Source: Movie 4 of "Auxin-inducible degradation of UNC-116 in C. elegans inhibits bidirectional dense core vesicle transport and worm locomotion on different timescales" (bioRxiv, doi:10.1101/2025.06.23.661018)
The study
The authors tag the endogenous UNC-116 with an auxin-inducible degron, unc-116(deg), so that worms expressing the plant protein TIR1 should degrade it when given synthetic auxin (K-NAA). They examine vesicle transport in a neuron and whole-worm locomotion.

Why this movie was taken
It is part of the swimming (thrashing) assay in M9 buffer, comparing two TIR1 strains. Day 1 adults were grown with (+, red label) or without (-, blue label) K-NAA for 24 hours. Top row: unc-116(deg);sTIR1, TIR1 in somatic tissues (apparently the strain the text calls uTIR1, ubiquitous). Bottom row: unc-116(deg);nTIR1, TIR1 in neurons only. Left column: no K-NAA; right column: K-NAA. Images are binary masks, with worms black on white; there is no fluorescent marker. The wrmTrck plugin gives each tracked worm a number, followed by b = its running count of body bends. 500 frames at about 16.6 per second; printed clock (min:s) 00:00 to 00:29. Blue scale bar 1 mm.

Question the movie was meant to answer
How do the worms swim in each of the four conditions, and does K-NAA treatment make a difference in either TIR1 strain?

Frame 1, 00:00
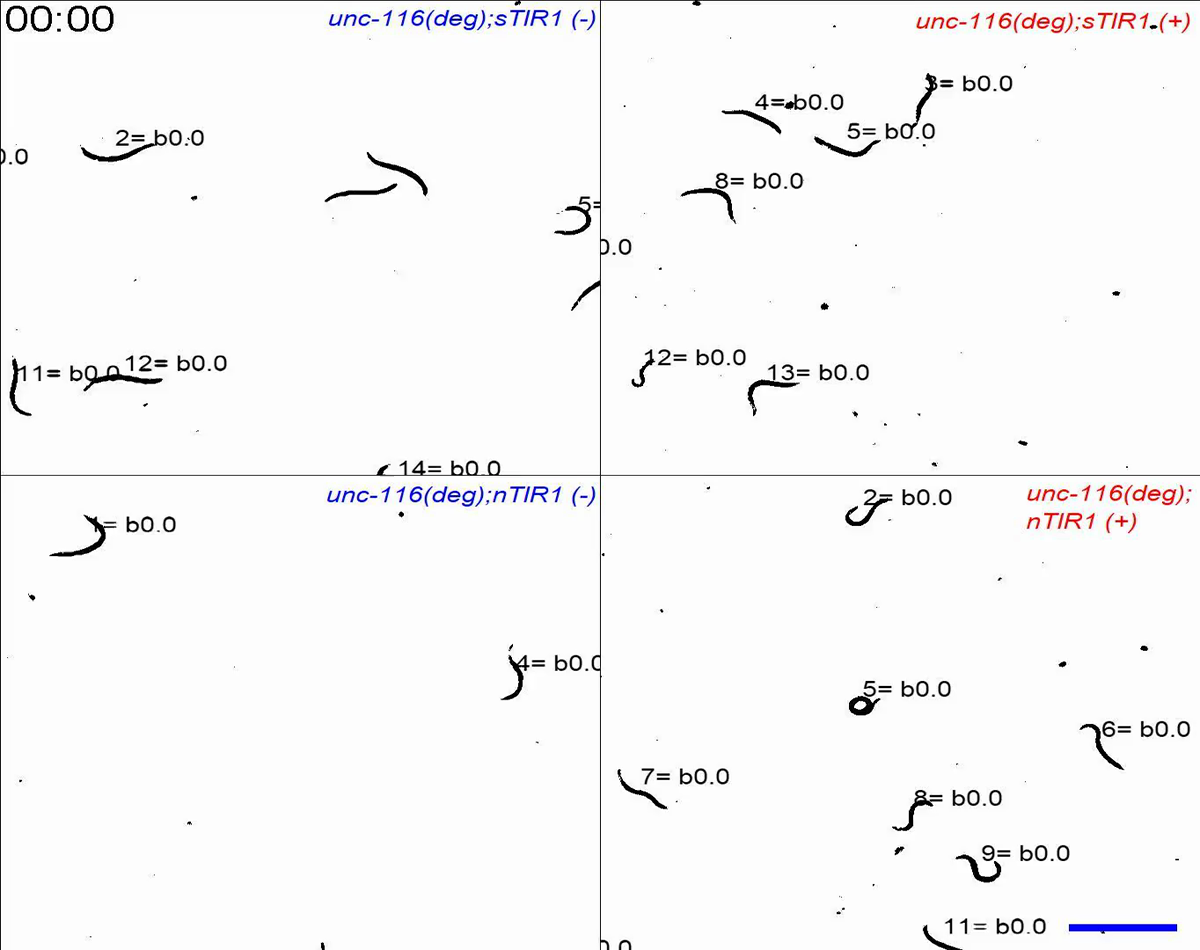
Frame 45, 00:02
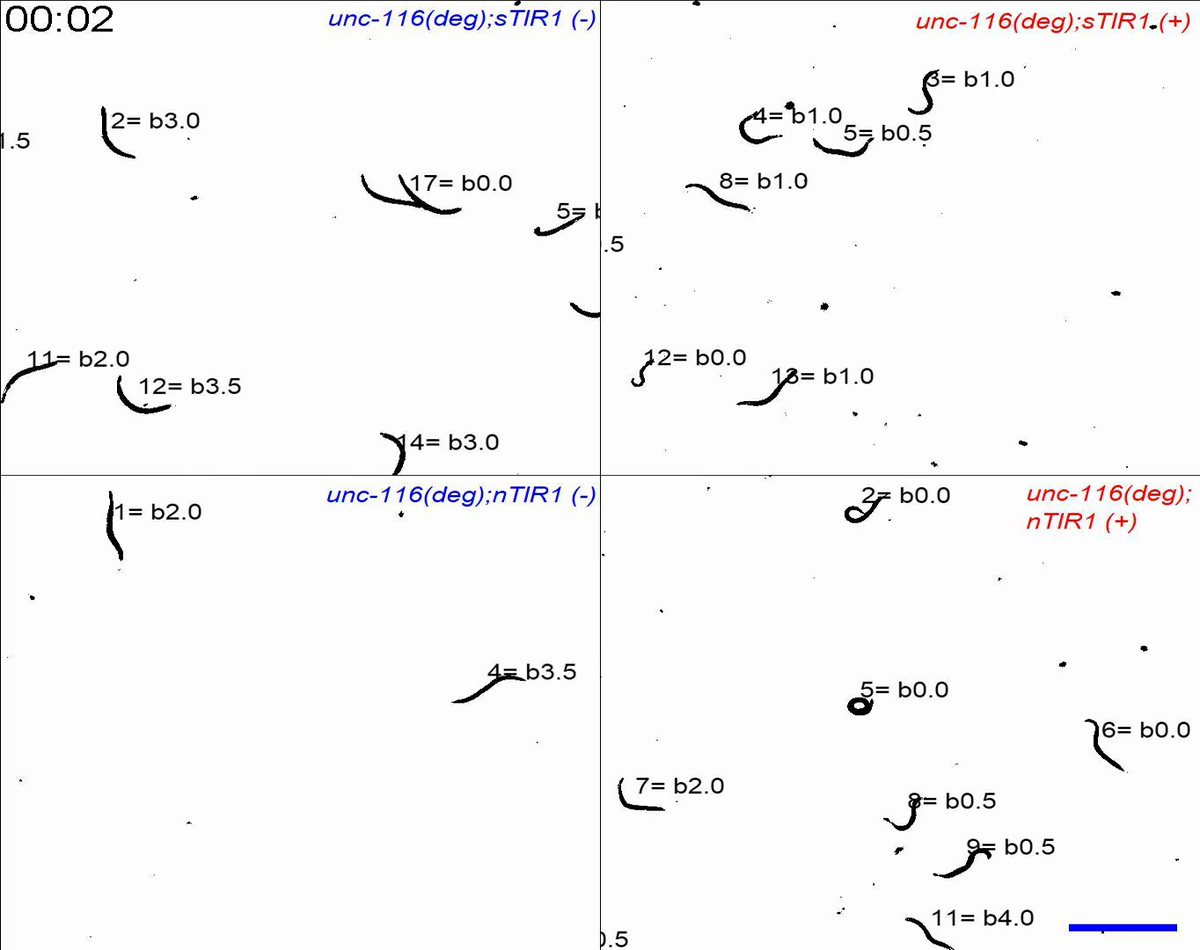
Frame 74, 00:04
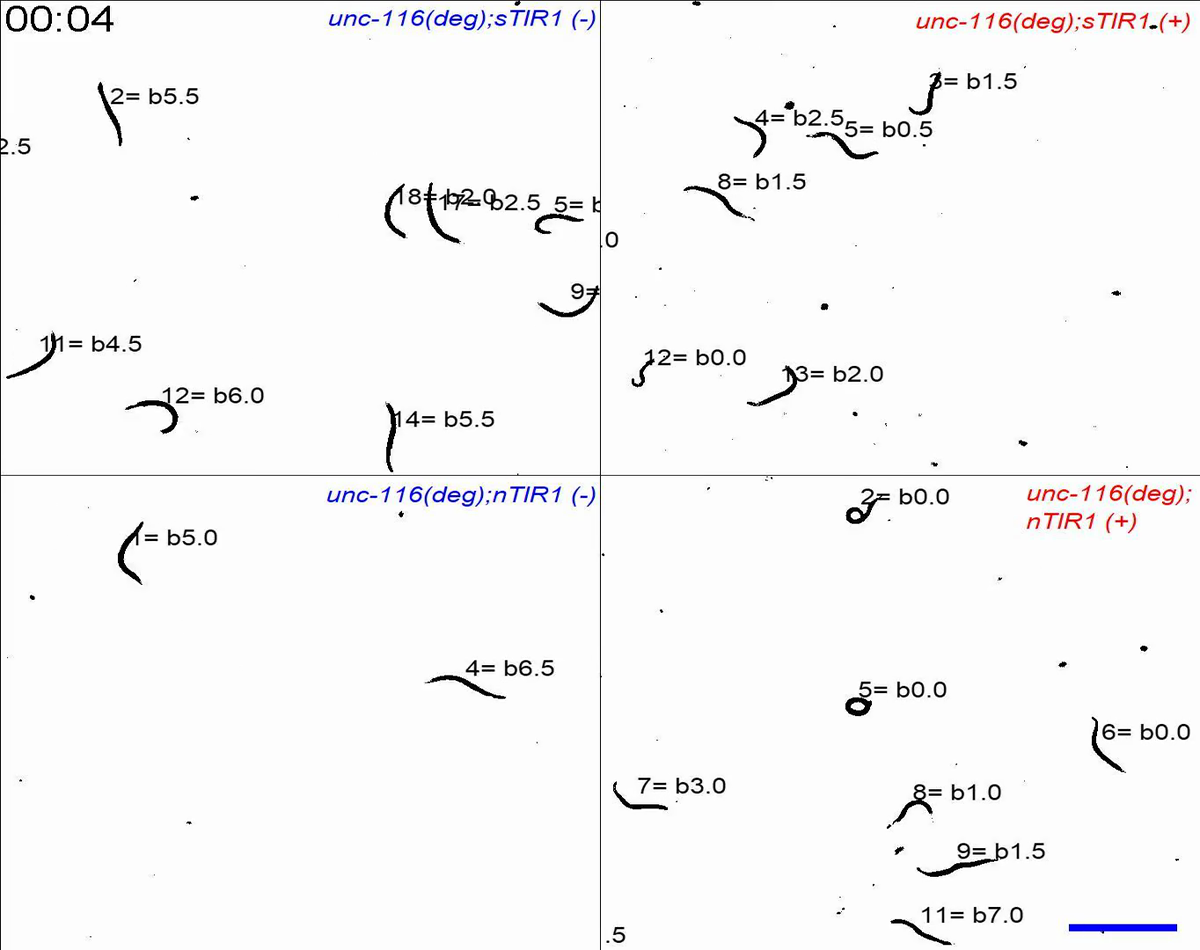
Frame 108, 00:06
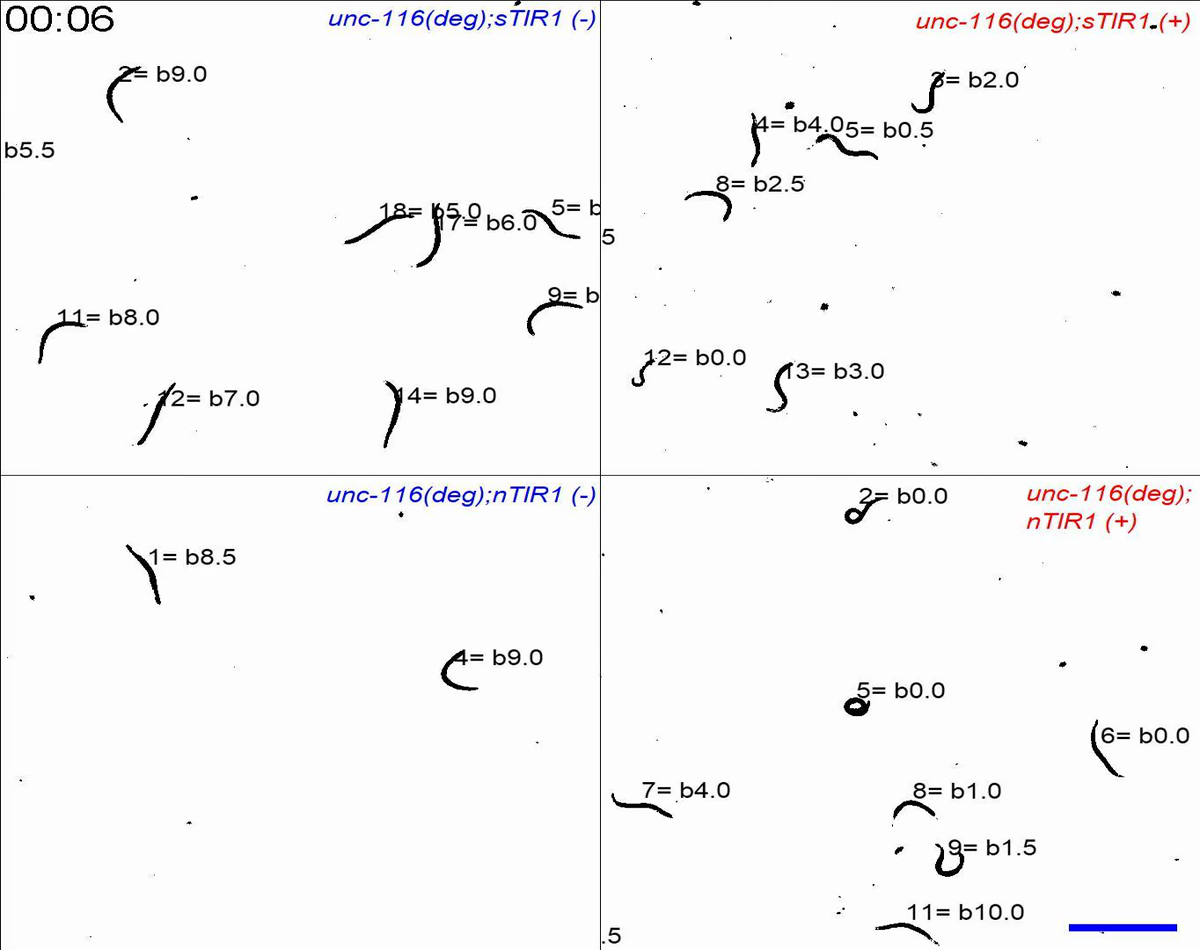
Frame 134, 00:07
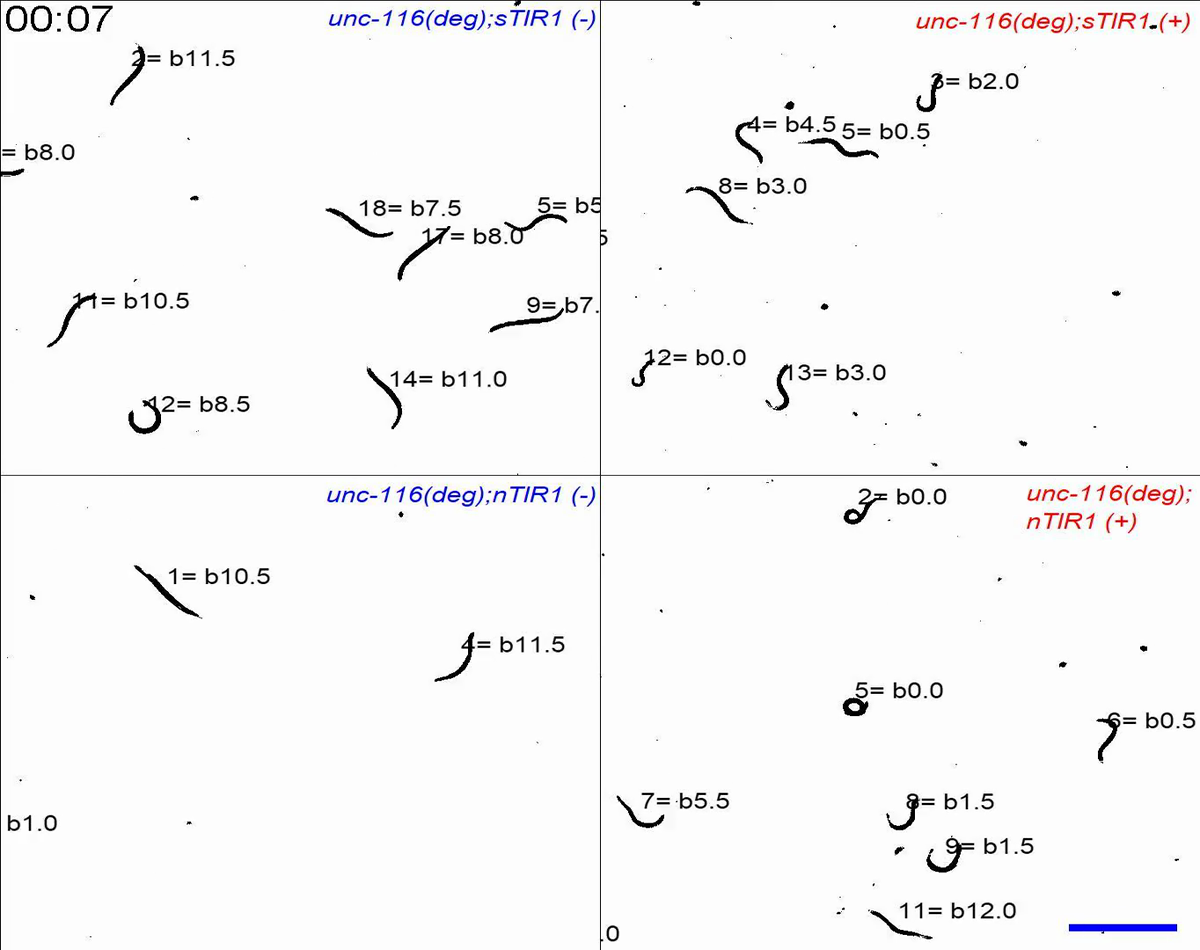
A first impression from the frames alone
Treated sTIR1 swimming runs down within 29 s, while controls keep pace. Seen in frames: the summary says there is no steady trend, but this group's gains are front-loaded. Worm 13 reaches 3.0 by frame 108, then adds only 0.5. Worm 3 reaches 2.0 by about frame 86, then adds 1.0. Worm 8 reaches 9.5 by frame 271, then adds none. The five worms together gain about 23.5 bends by frame 253 and about 11 afterwards, and worm 4 makes most of the later gain. Controls do not run down: sTIR1 worm 2 gains 23 then 19.5, sTIR1 worm 12 gains 19 then 19, and nTIR1 worm 4 gains 23 then 20. Inference: kinesin-1 loss may leave neurons, muscle or both with a reserve that use exhausts, such as mitochondria-derived ATP or releasable transmitter. The treated state would then include fatigue as well as a fixed slow rate. Only five animals contribute, and transfer to liquid could cause a brief arousal.

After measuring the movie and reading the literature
Kinesin-depleted worms stop and start; fatigue unproven
In one 30-second clip, five worms that had lost the kinesin-1 motor throughout the body moved less in the second half, but as stops and held postures more than as steady tiring, and worms that lost it only in neurons started about as often as they stopped, so fatigue is not shown.

First, what cannot be tested: one field per condition, no rest-and-recovery film, no muscle-only strain and no ATP or transmitter measure. The mechanism is therefore open.

The observation is right. From the printed counters, five somatically depleted worms make 23.5 bends by frame 253 and 11 afterwards; four controls show no group trend. Counter-free motion falls in 5 of 5, although in only 3 of 5 by more than 15%. The change differs from controls at p=0.048, uncorrected for picking this panel after seeing it; the sign-flip test gives 0.06.

The shape argues against fatigue as the main story. Worm 8, with 60% of the lost bends, swims harder until 16 s, stops within a second, and holds one C-shape. Worm 4, which makes most bends, slows only slightly. Worms 3 and 13 slow after two or three bends. Worm 13 also goes on changing shape, through a coil, while its counter stays at 3.0.

Neuron-depleted worms are the key comparison. In 3 of 7 motion rises, in 3 it falls and in 1 it is flat. Worms 5 and 6 start moving late. Across both strains 8 of 12 moving treated worms switch between active and quiet, and 0 of 4 controls do. Pooled, treated worms show no significant decline.

Evidence against my reading is real. Four of five somatic worms end quiet, against one of seven neuronal; four of 12 never switch; worm 13 and neuronal worm 7 decline in ways a line describes nearly as well as a step, and worm 7 is the best candidate for fatigue. Worms 3 and 13 are busiest in the first 5 s, as a fading response to added buffer would predict, and Movie 2 has a small early excess too. Crawling worms in Movie 5 show no decline.

Stop-start swimming with held postures remains the best account, at about 65%. Sudden stops and restarts with posing are known in wild-type worms (PMC7478975); what is left as new is only their appearance in these UNC-116-depleted worms. Whether the same switch is involved is not shown.

Figs 5-7 and the supplement, all viewed, report one average per worm and no time course. Splitting the authors' 47 to 50 treated tracks per strain (Fig 7A) into halves would settle whether the somatic decline is real; a film with a rest would test fatigue.

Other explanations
1. Arousal from adding M9 wearing off, about 20%. For: worms 3 and 13 are most active in the first 5 s (0.77 and 0.83, then 0.24 and 0.44), with best steps at 5.3 and 6.3 s; M9 was added after the worms; Movie 2 treated sTIR1 has a small early excess. Against: only 2 of 5 worms show it; worm 8 speeds up until 16 s; the decline persists without the first 5 s; no such transient in treated nTIR1.
2. Use-dependent fatigue (ATP or transmitter reserve), about 12%. For: 5 of 5 fall in motion and controls do not; nTIR1 worm 7 slows steadily (4, 3, 2.5, 2, 1.5 bends per 100 frames); worm 11 falls (9.5, 9, 6.5, 5.5, 8); even worm 4 dips after about 19 s (1.03 to 0.78). Against: worm 4, with most bends, falls least but one; worm 8 stops abruptly after speeding up; worms 3 and 13 slow after 2-3 bends; nTIR1 shows no group decline. Rest-recovery, ATP and transmitter release were not measured and cannot be from this clip.
3. Counter artefact as the whole cause, about 3%. Against: motion falls in 5 of 5. For in part: worm 13.
A tissue difference (somatic versus neuronal loss) could overlie any of these: p=0.058, 5 vs 7 worms, one field each.

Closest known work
Nearest, opened in passages: PMC7478975, wild-type episodic swimming stops and resumes suddenly, with active states of subsecond to tens of seconds, inactive of subsecond to hundreds of seconds, and a resting, posing state. Same: abrupt switching on this time scale. Differs: wild-type and egl-4 worms over days in a microfluidic device; no kinesin. Left as new: only that such switching is visible within 30 s in worms depleted of UNC-116.
PMC2834598 (opened, passages): quiescence in liquid under cholinergic and command-interneuron control, bouts of minutes.
PMC4102393 (opened, passages): 30 s swim trials; worms can stop and curl; curling rises with age.
PMC11423817 (opened, passages): unc-116(rf) body-bend rate extremely low; averages.
PMC13070256 (opened, passages): journal version of this study.
PMC10369933 (abstract only): kinesin-1 needed for axonal mitochondria.
PMC5385602 (abstract only): single swim sessions as exercise.
Nothing found in ten or fewer searches on within-trial decline in unc-116 worms; this is not proof of absence.

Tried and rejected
- Counter reading by absolute difference: wrong for zeros and some tens; replaced.
- Uniform decline: rejected, worm 8 gives 60% of the lost bends.
- Counter stall as the full cause: rejected.
- Repeated frames: none. Drift: no sustained drift in three specks.
- Settling confined to the first 5 s as full cause: rejected.
- Decline shared by all treated worms: not found, p=0.20.
- My earlier statement that 4 of 7 nTIR1 worms rise: narrowed to 3 rise, 3 fall, 1 flat.
- Pure unbiased switching as a complete account of sTIR1: weakened by 4 of 5 ending quiet.
- Limits: one field per condition; masks use the thick part of the body, so tips and thin worms are under-measured.

